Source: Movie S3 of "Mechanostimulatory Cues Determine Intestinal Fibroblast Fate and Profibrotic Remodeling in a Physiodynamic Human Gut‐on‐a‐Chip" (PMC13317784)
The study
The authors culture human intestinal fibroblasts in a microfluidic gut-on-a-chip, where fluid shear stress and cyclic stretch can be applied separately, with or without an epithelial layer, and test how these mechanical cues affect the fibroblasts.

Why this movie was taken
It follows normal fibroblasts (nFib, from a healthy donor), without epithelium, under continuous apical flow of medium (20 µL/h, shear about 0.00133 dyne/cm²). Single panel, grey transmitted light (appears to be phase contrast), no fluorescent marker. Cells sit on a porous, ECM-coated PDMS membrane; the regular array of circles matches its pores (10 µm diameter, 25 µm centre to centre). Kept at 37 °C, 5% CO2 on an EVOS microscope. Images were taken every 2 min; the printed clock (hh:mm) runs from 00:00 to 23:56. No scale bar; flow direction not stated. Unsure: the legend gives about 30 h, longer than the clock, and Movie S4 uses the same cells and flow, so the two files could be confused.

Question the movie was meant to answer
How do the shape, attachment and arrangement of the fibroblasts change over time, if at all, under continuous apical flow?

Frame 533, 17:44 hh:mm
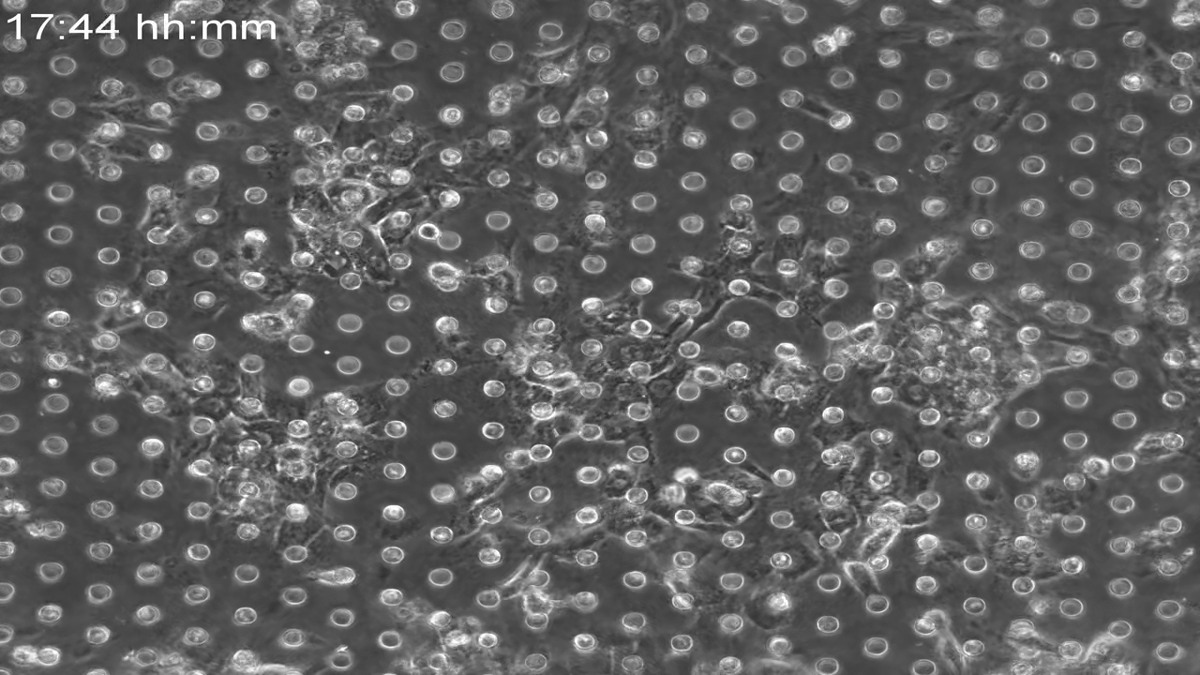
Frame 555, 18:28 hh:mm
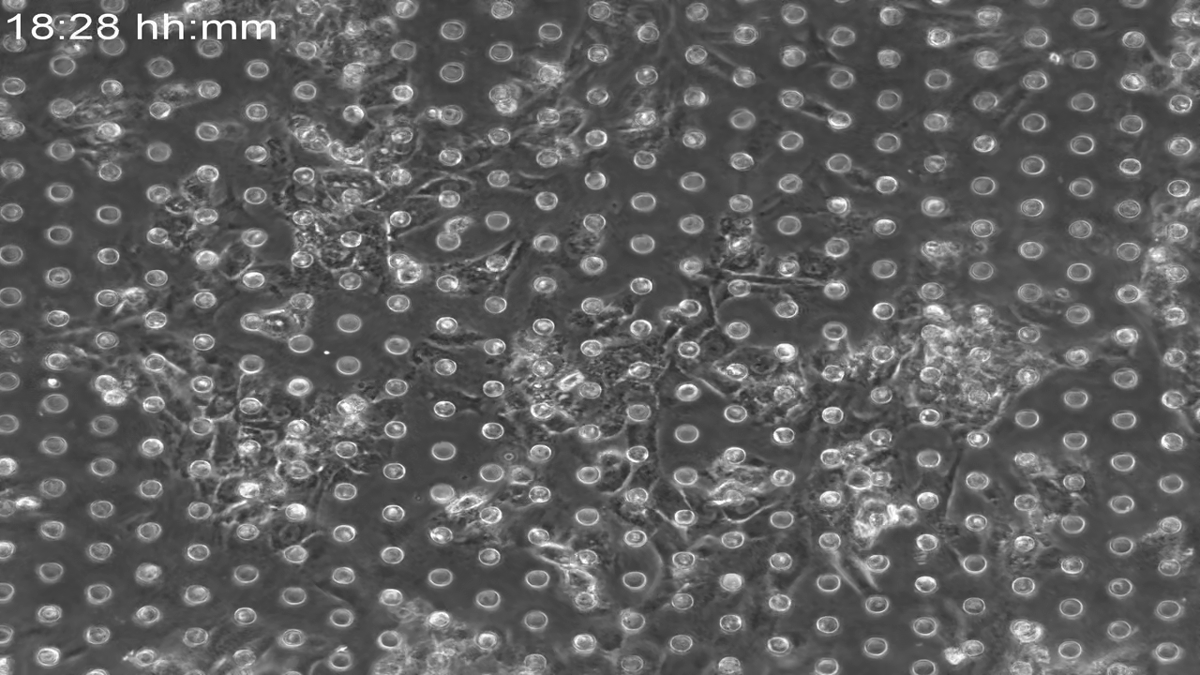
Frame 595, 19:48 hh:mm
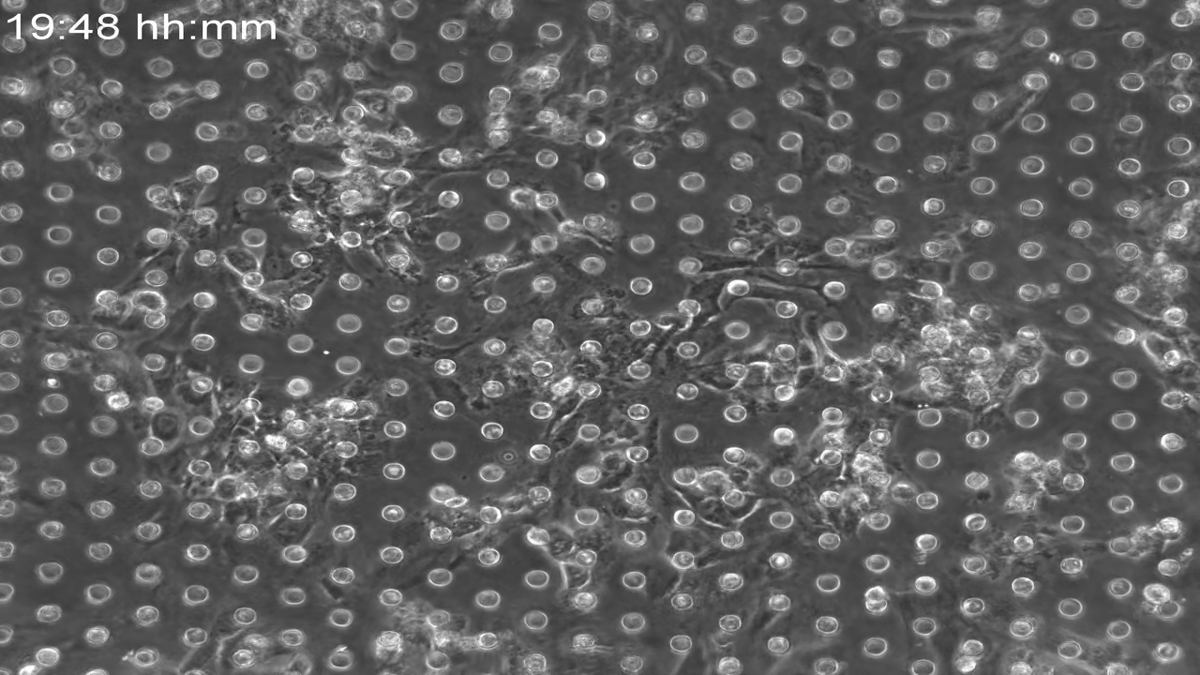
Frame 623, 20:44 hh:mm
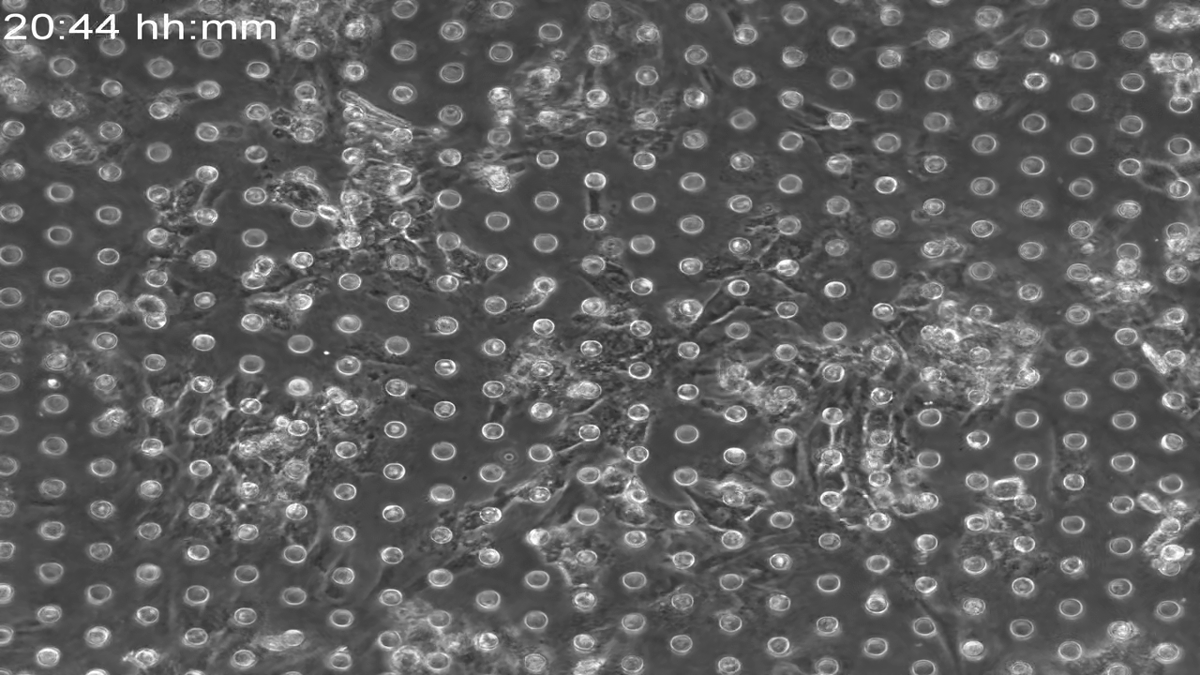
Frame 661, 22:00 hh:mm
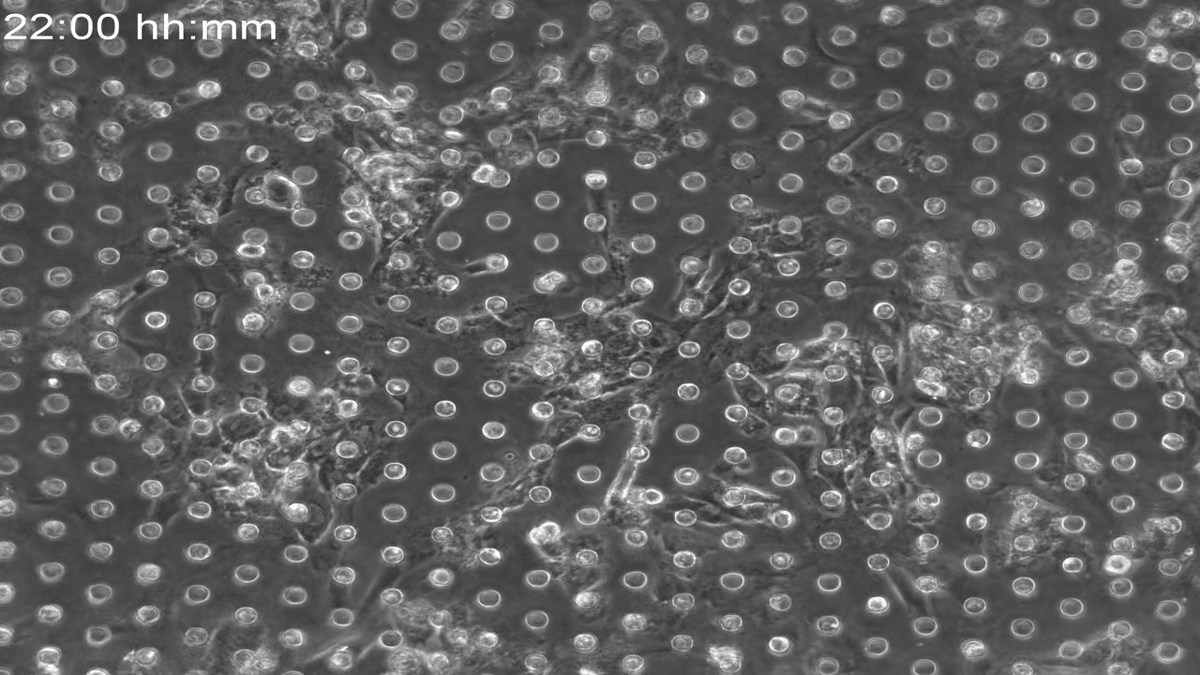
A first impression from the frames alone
Late shift from spread network to dome-like aggregates resembles active dewetting. Late frames show formerly spread, streaked groups drawing into bright masses with smooth rounded outlines, most clearly the upper-left cluster by 23:08 and the cluster below the strip by 23:48 to 23:56. The notes' compact fraction rises from 4.5% after the first break to 8% and then 10%, while open membrane does not steadily increase. In other cohesive tissues, rising contractility relative to adhesion makes sheets withdraw into clumps (active dewetting). The sparse fibroblast network here may be near that transition, with pulses and partial recovery. The timing near a recording break and the end of the file keeps handling as a rival cause.

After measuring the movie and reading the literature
Fibroblast clumping real, dewetting unproven in S3
In this movie gut fibroblasts under slow flow gradually form brighter, denser groups, which fits clumping the paper already reports; the idea that they pull loose and ball up under their own tension is not shown here, and only one closely examined clump in the companion movie looks like it.

The test that matters for dewetting went against it in Movie S3: none of four regions shows its footprint shrink by more than 6% between frames 529 and 707, and the two named clusters gain radius of gyration; the other two lose 3-5%. Outlines do not become rounder in either named cluster, and the upper-left mass loosens again after 23:08.

What is seen is brightening in place. Bright area rises in four of four regions, 1.7 to 2.3-fold, and across the field from 3.8% to 5.4% between frames 545 and 711 while open membrane stays constant. The shift is not purely late: dense texture rises at a similar rate for about 12.5 hours before the break, although bright area was nearly flat then. The break adds a step that partly relaxes within half an hour, and the picture change across it equals about 20 min of ordinary motion in a 4 min clock step. The last three kept frames change across the whole field and should carry little weight.

Movie S4 is the only other movie opened. One of two clumps measured withdraws: the left one loses about 40% of footprint and a third of its radius in four hours, and between 03:48 and 03:52 its taut strands release and it snaps compact. Contrary results are that the middle clump hardly shrinks in that period, the left window re-expands by 06:00, and its bright area shows no net rise. The snap resembles the tear-off and rounding of smooth muscle clusters, which were modelled as active dewetting and inhibited by blebbistatin. That resemblance is inference. Inward flow could not be measured, and traction, myosin, height and a static time-lapse are absent.

The source paper reports shrinkage in S3 and aggregation in S4, shows hemispherical aggregates, and gives heights of 28 and 47 um at days 4 and 10. It links apical shear to MMP-dependent loss of focal adhesions and apoptosis. Keyword searches found no dewetting account. Figures 1 and 6 and the supplementary images were not viewed.

Conclusion: S3 most likely shows an early part of a published aggregation, partly confounded by restarts. Dewetting cannot be decided from S3 and is not supported by its footprints. What remains is a modest hypothesis from one closely inspected S4 clump, testable with myosin inhibition, height maps and a flow-off time-lapse.

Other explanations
1. Restart or handling artefact alone (about 15% for the whole rise, about 85% for the step at frame 533). For: jumps at 141-143 and 531-533 with decaying motion. Against: dense texture already rose for about 12.5 h before the break and bright area rises for hours after.

2. Rounding and death with cells settling on clusters (about 50%, compatible with aggregation). For: caspase and adhesion data in Figure 3; bright rounded single cells. Against: clusters stay protrusive. No death marker in the movie; untested here.

3. Focus or illumination change (about 10% for the main trend; likely contributes at 715-719). For: whole-field change in the last kept frames. Against: rise accumulates over hours in all four regions.

4. Passive sweeping together by flow (about 10%). Flow direction not stated, cluster drift not measured; untested.

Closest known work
PMC13317784 (source, opened): same cells, flow and aggregation; no dewetting reading found.

PMC10008632 (opened, passages), the nearest mechanism: smooth muscle cells form hemispherical clusters by hole opening, retraction, tear-off, rounding and fusion, modelled as active dewetting and inhibited by blebbistatin. Same: a contractile mesenchymal cell type, and one S4 clump shows retraction, tear-off and rounding. Different: dense sheet on plastic or fibronectin-coated glass, no flow, inhibitors tested. Left as new: only the possible extension to shear-exposed gut fibroblasts.

PMC8514103 (opened, passages): RAS-transformed epithelial islands dewet abruptly; ROCK or myosin inhibition prevents it. Different: epithelium, oncogene.

PMC8478414 (abstract only): confined rat fibroblasts become compact. PMC6753015 (could not be opened; known only as cited).

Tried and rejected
Optical-flow test of inward motion: no output, so no evidence either way. Whole-field correlation to ask whether S4 continues S3: dominated by the pore lattice. Frozen frames: none among kept frames; drift about 2 px or less. Region outline test: noisy, no rounding found. Original epithelial wetting paper not readable. My first draft said lower-left bright area triples; that used frames affected by the end-of-file change, and the safer figure at frame 707 is 2.3-fold.

